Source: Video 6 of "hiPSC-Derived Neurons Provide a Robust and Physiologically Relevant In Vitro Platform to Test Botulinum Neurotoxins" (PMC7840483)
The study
The authors compare neurons derived from human induced pluripotent stem cells as test systems for botulinum neurotoxins (BoNTs). They also plate commercial human motor neurons directly over human immortalized myoblasts (line AB1167c4), which are kept in differentiation medium, and film the cocultures in 96-well plates after about 15 days.

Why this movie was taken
It belongs to the recordings of myotube contractions with and without drugs or toxin. The printed labels read "Contractions recording" and "BoNT 5nM condition", with "BASAL" in the first frame and "6h after addition" in the last, so it appears to show one culture before and after toxin. The toxin is probably active BoNT/A, a protease that cleaves SNAP25; the label does not give the serotype. Imaging is transmitted light without fluorescent markers; the methods state phase contrast, 10X, 37°C, one frame every 600 ms for 1 min 30 s per recording. Playback speed, the frame at which the label changes and the scale are not known.

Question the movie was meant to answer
What movement, if any, is seen in the culture in the basal recording and in the recording 6 h after toxin addition, and where?

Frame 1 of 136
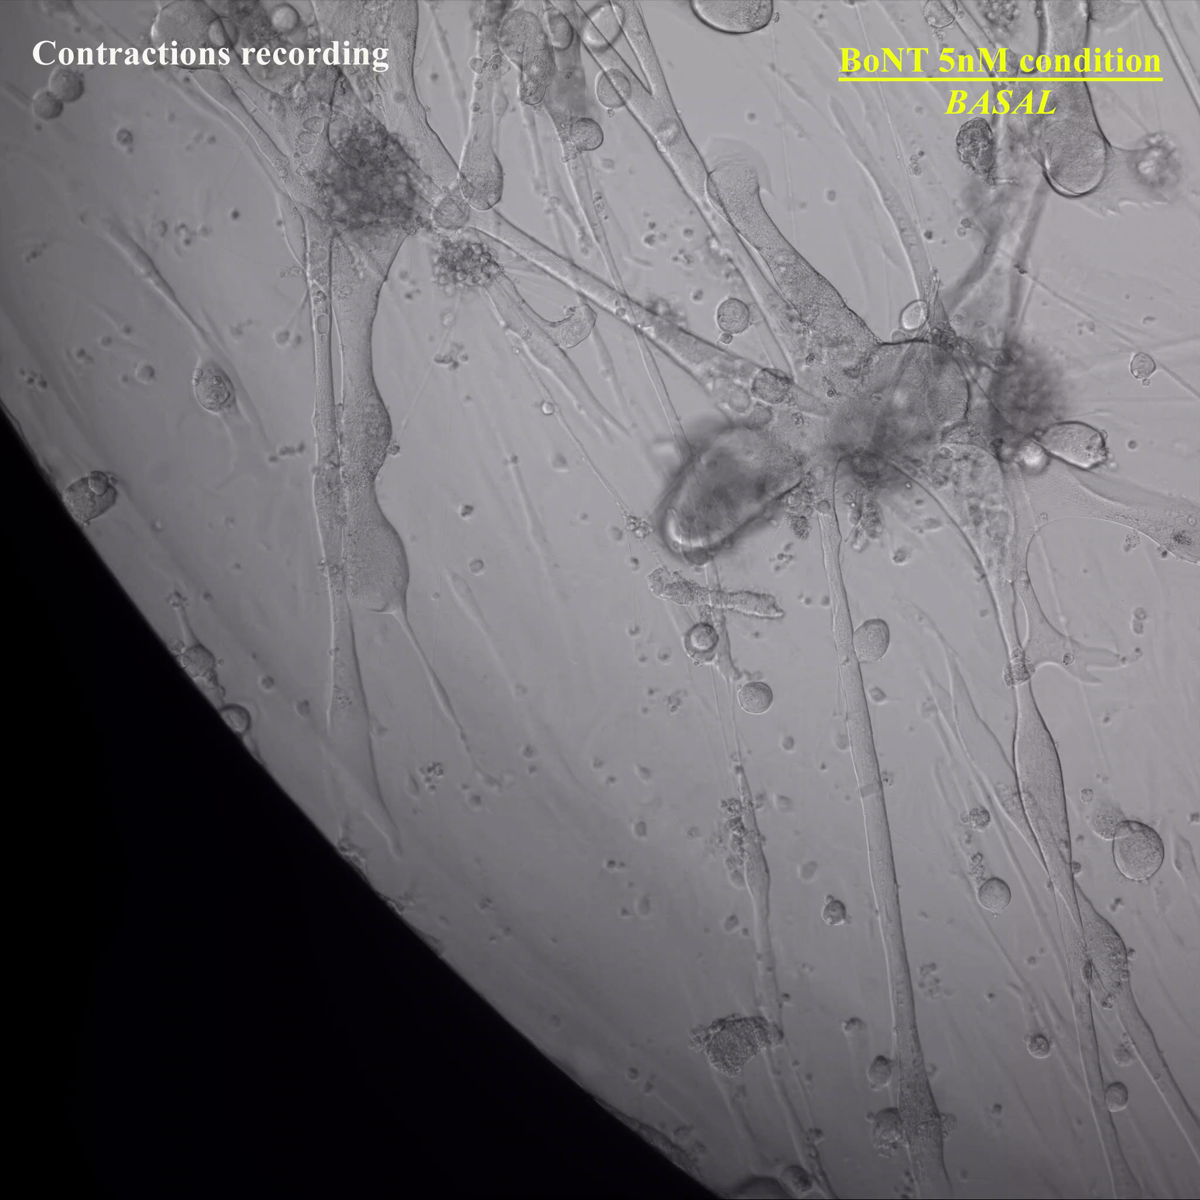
Human myotubes, fused from AB1167c4 myoblasts, share this well with iPSC-derived motor neurons, and the experiment asks whether the neurons drive them to contract. At a working neuromuscular contact, a firing axon takes up calcium, SNARE proteins including SNAP25 fuse its vesicles, and acetylcholine opens receptors on the myotube. The muscle membrane depolarises, internal stores release calcium, and actomyosin shortens the cell. BoNT/A, if that is the serotype, enters nerve terminals and cleaves SNAP25, so it should silence nerve-driven twitches while leaving the contractile machinery intact. In other cocultures of this myoblast line, myotubes grown without neurons did not contract, and tetrodotoxin or tubocurarine stopped contraction (PMC8647380), so movement here would probably be nerve-driven.

In this basal frame, long myotubes run across the well and converge on thick, out-of-focus clumps, which are probably neuronal cell bodies mixed with piled-up muscle cells. Axons and synapses cannot be identified without markers. Near the well edge, one myotube swells into a blunt end that narrows to a thin tail, suggesting it has partly retracted and is held by few attachments, so a contraction there would move it visibly. Many rounded cells and fragments suggest some cell loss before any toxin. A single frame cannot show whether any myotube is contracting, so these positions may be resting or pulled.

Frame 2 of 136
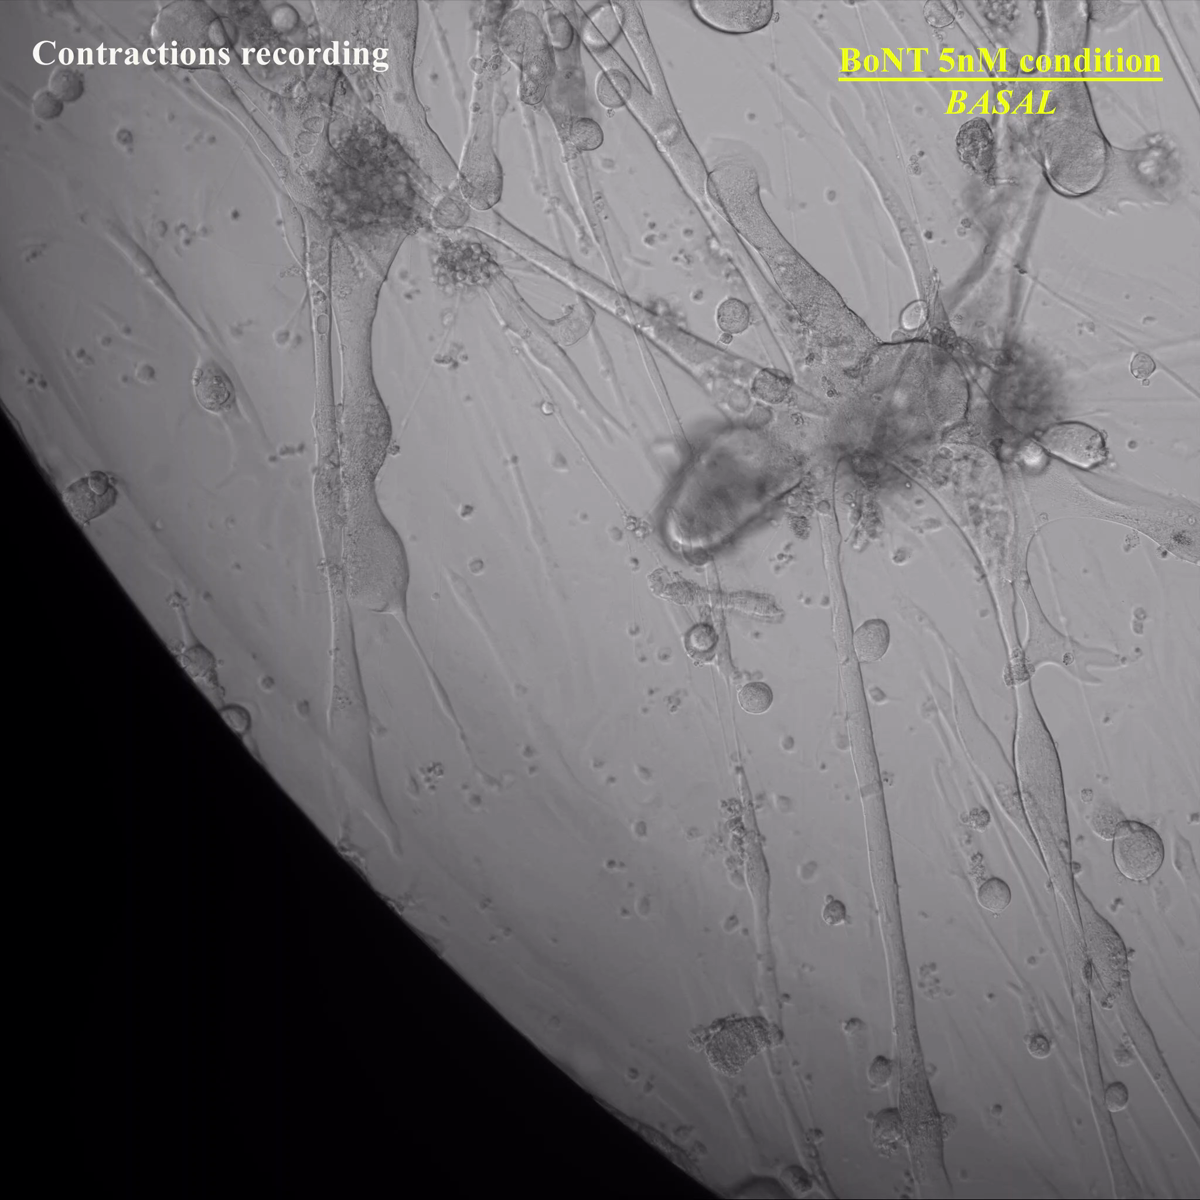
The muscle is already active: parts of the network move between these two frames while the surroundings stay fixed. A curved, bulb-ended cell beside the swollen myotube's clump is pulled toward that clump, and the upper part of the long myotube strung between this clump and the central one shifts the same way. The raised lobe at the central clump and the rod-shaped fragment beneath it slip slightly in the opposite direction. One muscle cell is therefore probably shortening, while whatever displaced the lobe may be relaxing. The swollen myotube near the well edge stays still, so the force is local to the fibres between the clumps.

The shifts are tiny, about 1% of the rod's length or less, and are easy to miss by eye. If each movie frame is one capture, about 600 ms separates them, fast enough for a twitch and too fast for crawling. Whether acetylcholine from the neurons triggers it cannot be seen here.

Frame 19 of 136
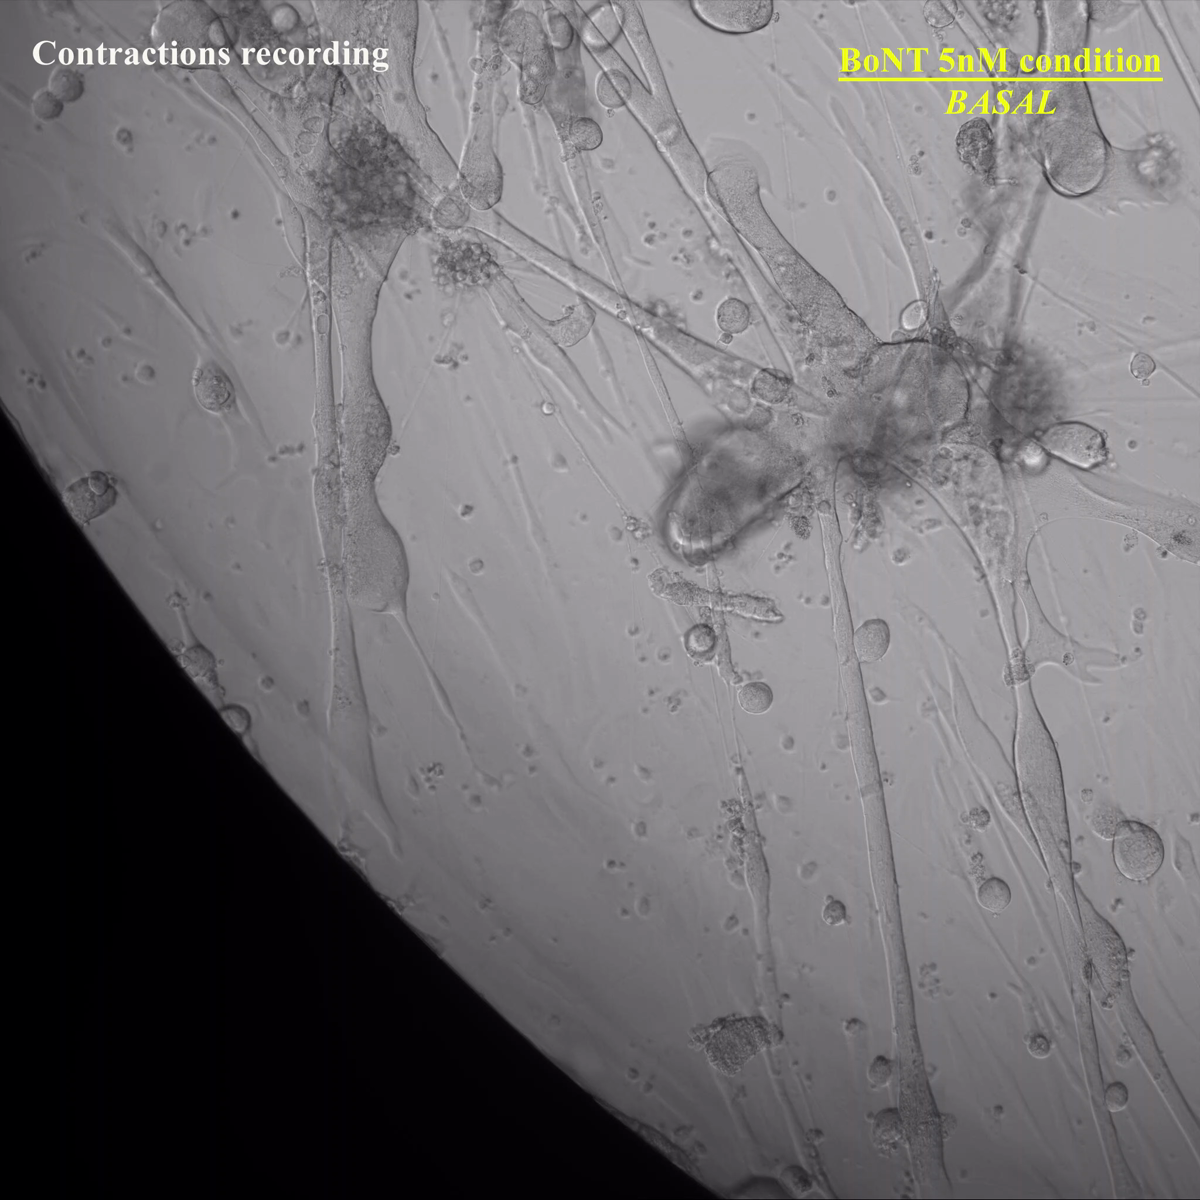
The muscle network between the two clumps twitches repeatedly over this basal stretch. The lobe at the central clump begins displaced toward the swollen myotube's clump and springs back by frame 3, then is jerked the same way near frames 8 and 12, with a weaker pull near frame 16. The rod beneath it is lifted toward the lobe each time, by about 1% of its length at frames 8 and 12. The long myotube strung between the clumps and the upper part of the fibre leaving the central clump shift in the same frames. The displacement reverses within one or two frames, as expected if actomyosin shortens a myotube briefly and releases it. Settling or a focus change would not keep reversing at these places alone.

The bulb-ended cell near the swollen myotube's clump is also pulled at other moments, such as frame 6, when the lobe barely moves, so at least two muscle cells probably fire separately. The lobe and rod look carried along rather than contracting themselves. The swollen myotube by the well edge stays still. Motor neuron firing could pace these irregular twitches, but no marker here reports it.

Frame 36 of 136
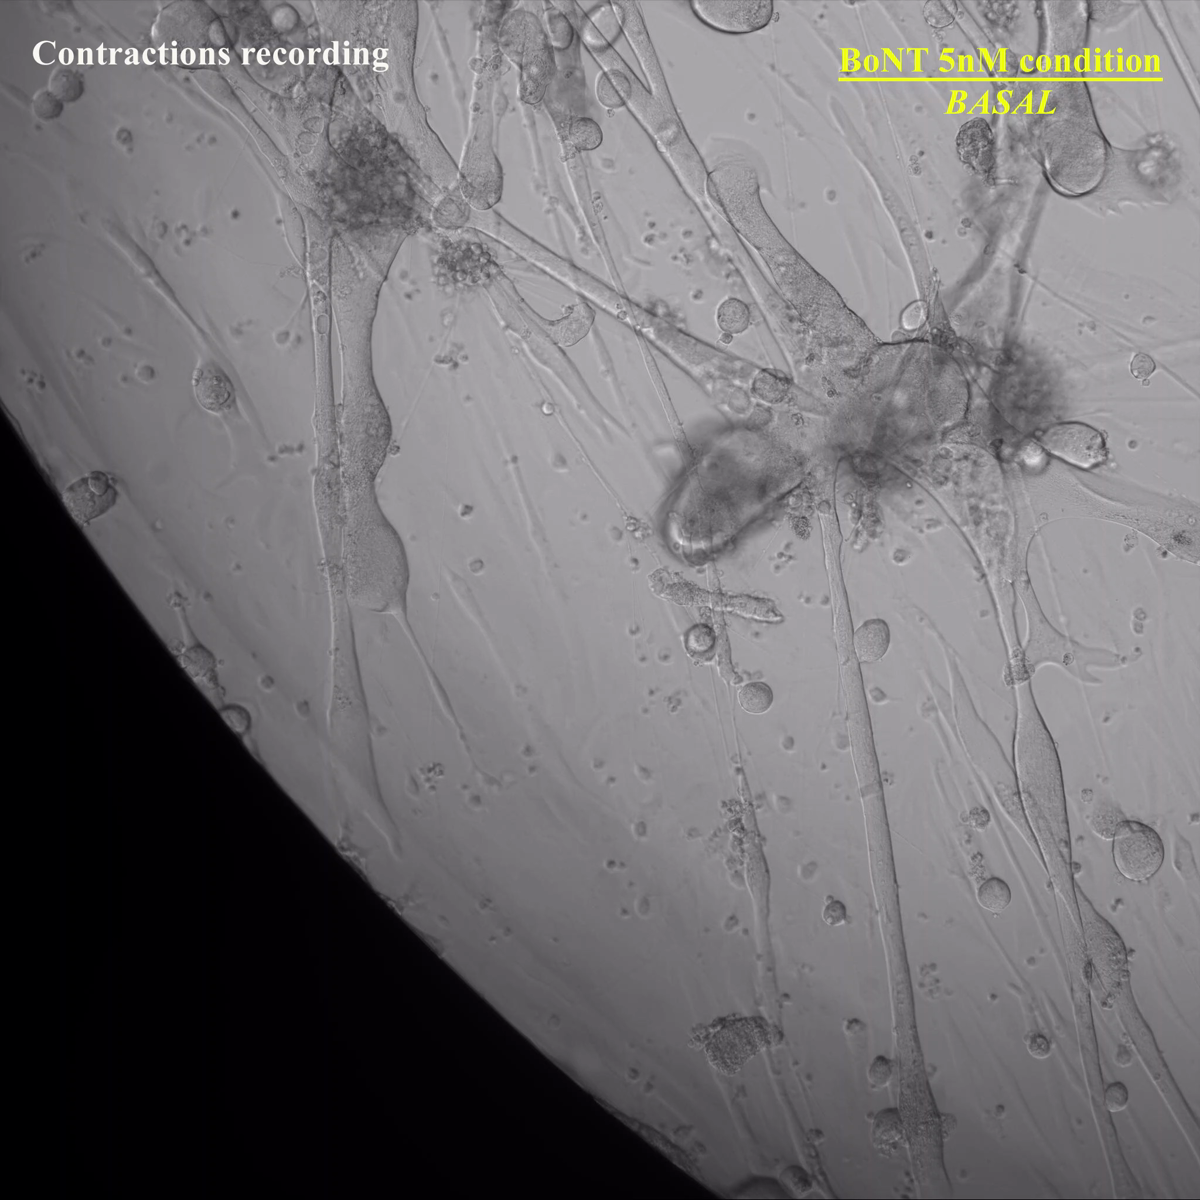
The network between the clumps keeps twitching, and the strongest basal contractions so far fall in this interval. The lobe is pulled toward the swollen myotube's clump at frames 23 and 25, again at frame 30, and more weakly at frame 21. At frames 23 and 25 the rod beneath it rises by nearly 2% of its length. The long myotube between the clumps shifts in the same frames and the lobe is almost fully back in the next one, so each event fits a brief shorten-and-relax cycle lasting about a second or less if frames are 600 ms apart. The endpoints look alike because the muscle has relaxed again at both.

The bulb-ended cell and its clump are pulled without the lobe at frames 26 and 32, which supports a second contracting cell near the swollen myotube's clump. Irregular spacing, with pairs and pauses, resembles the spontaneous firing of motor neurons, though muscle cells could also set it. The swollen myotube by the well edge takes no part. This gives the toxin comparison a real, if small, basal activity to lose.

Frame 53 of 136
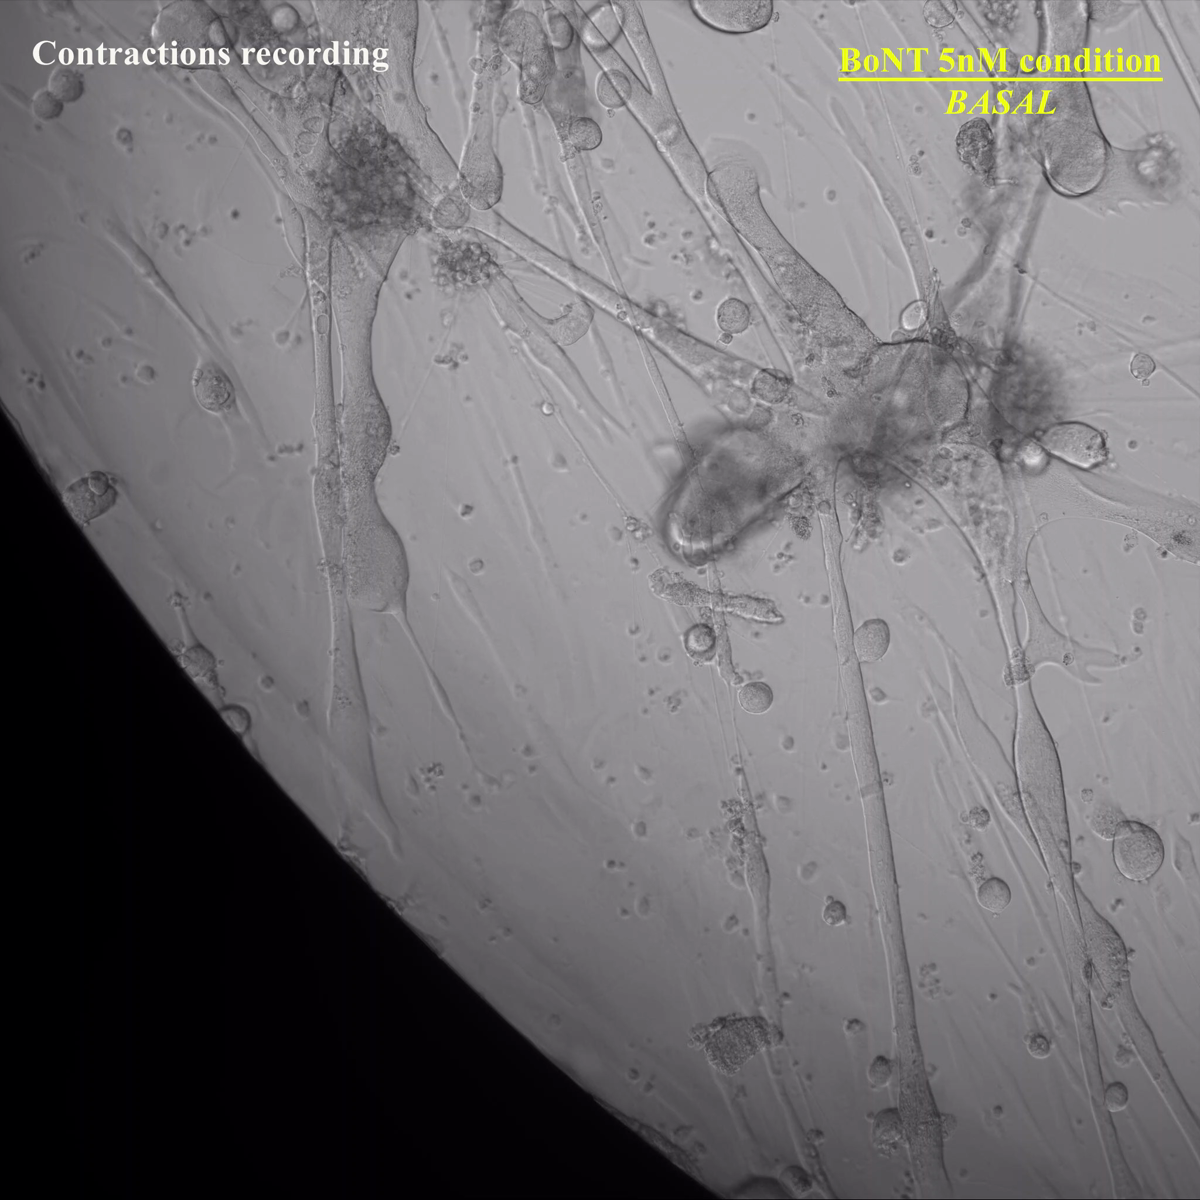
The network gives one more clear twitch and then falls nearly quiet. At frame 37 the lobe and rod are again pulled toward the swollen myotube's clump, the long myotube and the fibre below the central clump shift with them, and all are back in the next frame. Afterwards the lobe and rod do not jump again in this interval. The bulb-ended cell beside the swollen myotube's clump still receives small pulls, mainly at frames 43, 46 and 51, so a muscle cell near that end probably keeps contracting weakly.

Twitching is therefore episodic before any toxin: the stronger source can stop on its own while the weaker continues. A pause between bursts of motor neuron firing, depleted transmitter or a tired muscle cell could each explain it. The swollen myotube and the tapering fibre end by the well wall stay still throughout.

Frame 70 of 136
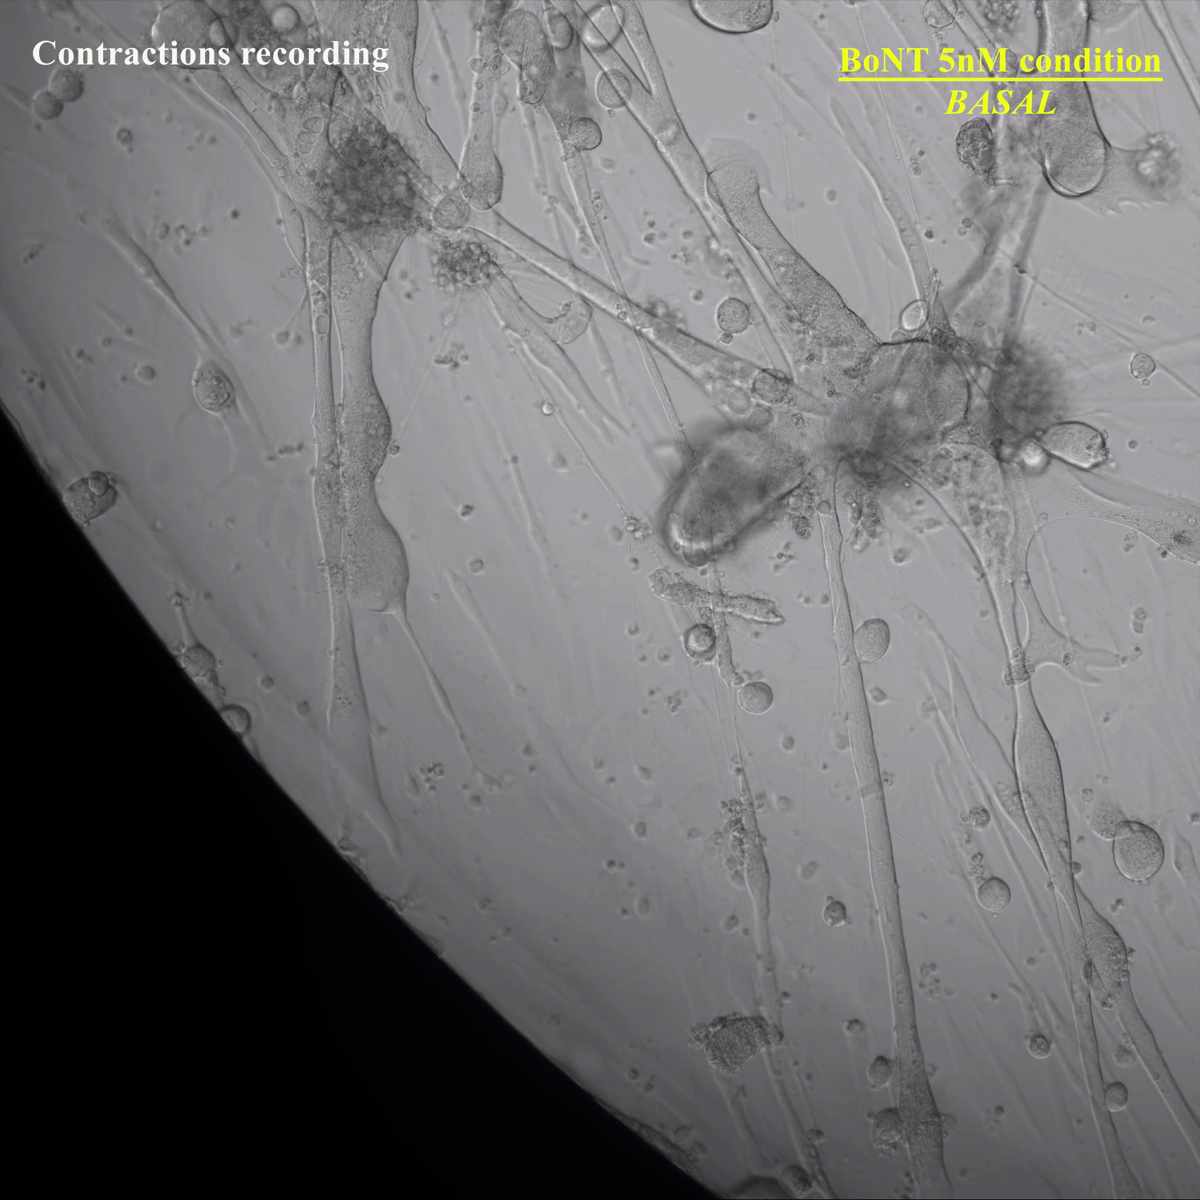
The muscle network is now nearly silent, although the recording is still basal. The lobe and rod hold their places apart from a slow creep, and the long myotube between the clumps gives no clear jerk. The bulb-ended cell near the swollen myotube's clump shows only a feeble pull near frame 58, with perhaps a fainter one near frame 61. The swollen myotube and the tapering fibre end by the well wall do not move.

The stronger twitches last occurred at frame 37, so the pause lasts about 20 s if frames are 600 ms apart. The same cells were contracting earlier, so an immature contractile apparatus or a lack of excitability cannot explain the quiet. A lull in motor neuron firing or reduced transmitter release is more likely, but a change within the muscle is also possible. A spontaneous pause this long means that a short silent stretch after BoNT would not by itself show a nerve block.

